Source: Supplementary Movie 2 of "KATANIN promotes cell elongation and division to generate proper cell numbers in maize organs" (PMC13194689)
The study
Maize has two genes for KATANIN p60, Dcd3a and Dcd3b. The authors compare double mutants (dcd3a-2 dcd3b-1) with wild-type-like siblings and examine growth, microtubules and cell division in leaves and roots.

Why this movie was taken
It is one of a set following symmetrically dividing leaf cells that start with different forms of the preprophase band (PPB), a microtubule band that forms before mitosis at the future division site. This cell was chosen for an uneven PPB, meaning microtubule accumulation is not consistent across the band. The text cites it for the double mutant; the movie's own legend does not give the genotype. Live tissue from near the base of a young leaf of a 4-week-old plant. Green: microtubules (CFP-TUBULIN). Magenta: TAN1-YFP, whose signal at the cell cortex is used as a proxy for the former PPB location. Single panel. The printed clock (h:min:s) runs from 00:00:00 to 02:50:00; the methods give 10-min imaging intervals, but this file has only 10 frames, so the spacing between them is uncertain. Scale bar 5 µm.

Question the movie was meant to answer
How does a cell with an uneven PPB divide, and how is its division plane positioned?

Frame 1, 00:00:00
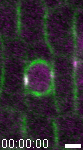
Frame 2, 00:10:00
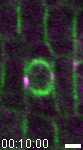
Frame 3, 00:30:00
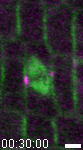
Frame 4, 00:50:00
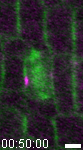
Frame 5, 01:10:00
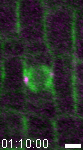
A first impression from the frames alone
A very uneven division-site mark is read by position, not by amount. Frames: TAN1 stays strong on one side wall and weak on the other from prophase to late cytokinesis. Even so, both phragmoplast edges are close to their sites in the same frame (01:10) and both are cleared by 01:30. The later tubulin line joins each wall within about 1 µm of its starting TAN1 site and keeps the 11 to 14 degree tilt. Inference: beyond a low threshold of mark, phragmoplast guidance may be insensitive to amount. This section cannot exclude a stronger mark elsewhere on the ring, or placement set by spindle axis and geometry alone.

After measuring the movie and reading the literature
Lopsided division-site mark, wall still correctly placed
In one maize leaf cell the protein marking the future division site is about two to three times stronger on one side than the other, yet the new wall ends near both marked spots; the source paper already reports normal placement in 23 of 23 such cells and pictures this one.

What cannot be tested comes first. Whether a plant cell reads the position of its division mark but not its amount needs many cells, the full ring in 3D and removal of one side. This movie is one section of one cell at 20-min spacing, so that mechanism is untested.

The description itself holds. TAN1-YFP is 1.8-3.5-fold stronger on the left than the right in 7 of 7 frames to 01:50, the weak side clear of noise, whereas a normal cell is near equal. The wall, fitted without its junctions, tilts 11 degrees against 12-14 for the TAN1 line and ends about 0.3 µm from both sites. A harsher bootstrap leaves errors up to 0.7 and 1.2 µm, and tilts of 0.2-13 degrees, possible.

Several measurements go against the reader's inference. Tubulin at the two sites is only mildly and inconsistently uneven, so focus could exaggerate the TAN1 difference. Arrival in the same frame says little: at 0.30 µm/min a phragmoplast crosses more than the half-cell of 4 µm between frames, and it starts centred. The spindle is already tilted 12-20 degrees, predicting the same wall, and the side-wall perpendicular is not excluded. In the one-sided cell of Movie 3 the far side has little or no TAN1 and is reached about 30 min later, yet a transverse wall forms; its end is about 1.1 µm off on the strongly marked side. So a strong mark does not guarantee precision, and a weak mark may not be needed.

The source paper already reports the result: 23/23 uneven cells, with this movie cited, and 7/7 one-sided cells divide in normal position. Fig. 5e shows this cell with both sites arrowed and overlaid on the finished wall. Telophase is longer with uneven bands, 60 against 40 min, p = 0.02, although total time is not significantly different. Placement is normal; timing is not wholly insensitive.

Outside symmetric divisions, amount matters. In subsidiary divisions of the same mutant the weaker side was correct in 4/9 uneven cells, and 6/6 one-sided cells were misoriented on the unmarked side; the authors draw the contrast with symmetric divisions. In dcd1, 26/33 cells with background-level TAN1 were misoriented. Dependence on local TAN1 is thus in print.

Verdict: real in 1 of 1 cell, already the paper's conclusion. Only a per-side ratio for one cell is added.

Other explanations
(1) Spindle axis and cell geometry place the wall; weak mark unnecessary. FOR: spindle tilt 12 degrees in frame 4; phragmoplast centroid x 38.1 against midline about 38.5, so equal arrival is expected regardless of TAN1; 7/7 one-sided cells normal; bootstrap does not exclude side-wall geometry. AGAINST: 11 misoriented PPBs gave matching misoriented divisions; the spindle may itself follow the PPB. About 0.4, not separable here.
(2) Amount affects timing but sampling hides it. FOR: 20-min frames at 0.30 µm/min allow 6 µm, more than the half-width of about 4 µm; telophase 60 min in uneven (n = 23) against 40 in normal (n = 17), p = 0.02. AGAINST: total time not significantly different, p = 0.08; Fig. 5e at 1:20 shows both edges at the cortex. About 0.4; compatible with the main explanation.
(3) Section artefact: TAN1 stronger elsewhere on the ring, or the weak side out of focus. FOR: single panel; tubulin at the two sites is nearly equal; a side out of focus would look weak. AGAINST: inequality lasts 7 frames; authors class the cell as uneven; Fig. 5a X-Z views show bands running along both side walls in other uneven cells. About 0.25 that the true inequality is much smaller.
(4) Clipping or bleaching: clipping lowers the apparent ratio and both sides fade together; about 0.02 as the cause.

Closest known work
PMC13194689 (source, opened): same cell, same conclusion; does not quantify the left/right TAN1 ratio.
PMC13615675 (opened, passages), nearest beyond the source: same mutant and markers, subsidiary mother cell divisions. Stronger side correct 9/9, weaker side 4/9 correct and 5/9 misoriented; one-sided far side misoriented 6/6. Contrasts this with symmetric divisions. Same: unequal TAN1 against phragmoplast outcome. Differs: asymmetric divisions, where amount matters.
PMC11234383 (opened, passages): dcd1 partial PPBs; 26/33 cells with background-level TAN1 misoriented; 50/53 misoriented later-stage divisions had undetectable TAN1.
PMC13539979 and PMC5443160: abstracts only; PPB dispensable in Arabidopsis cambium; Arabidopsis katanin division defects.
Left as new: only one cell's per-side ratio.

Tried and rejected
Same-frame arrival as evidence: rejected, 20-min frames cannot resolve it. My first statement that wall ends lie within 0.3 µm: widened after the bootstrap. Tilt as a test against wall geometry: weakened by the same bootstrap. My first statement that Movie 3 has no far-side TAN1: narrowed to 'small, trace or bleed-through not excluded'. Frame 7 wall fit: 9/21 inliers, discarded. Top-wall fit: contaminated on the right, qualitative only. Automated bar reading in Movies 1 and 3 was contaminated by the time stamp; Movie 3 scale read by eye (about 32 px = 10 µm). TAN1 ratio in frames 8-10: too close to noise.

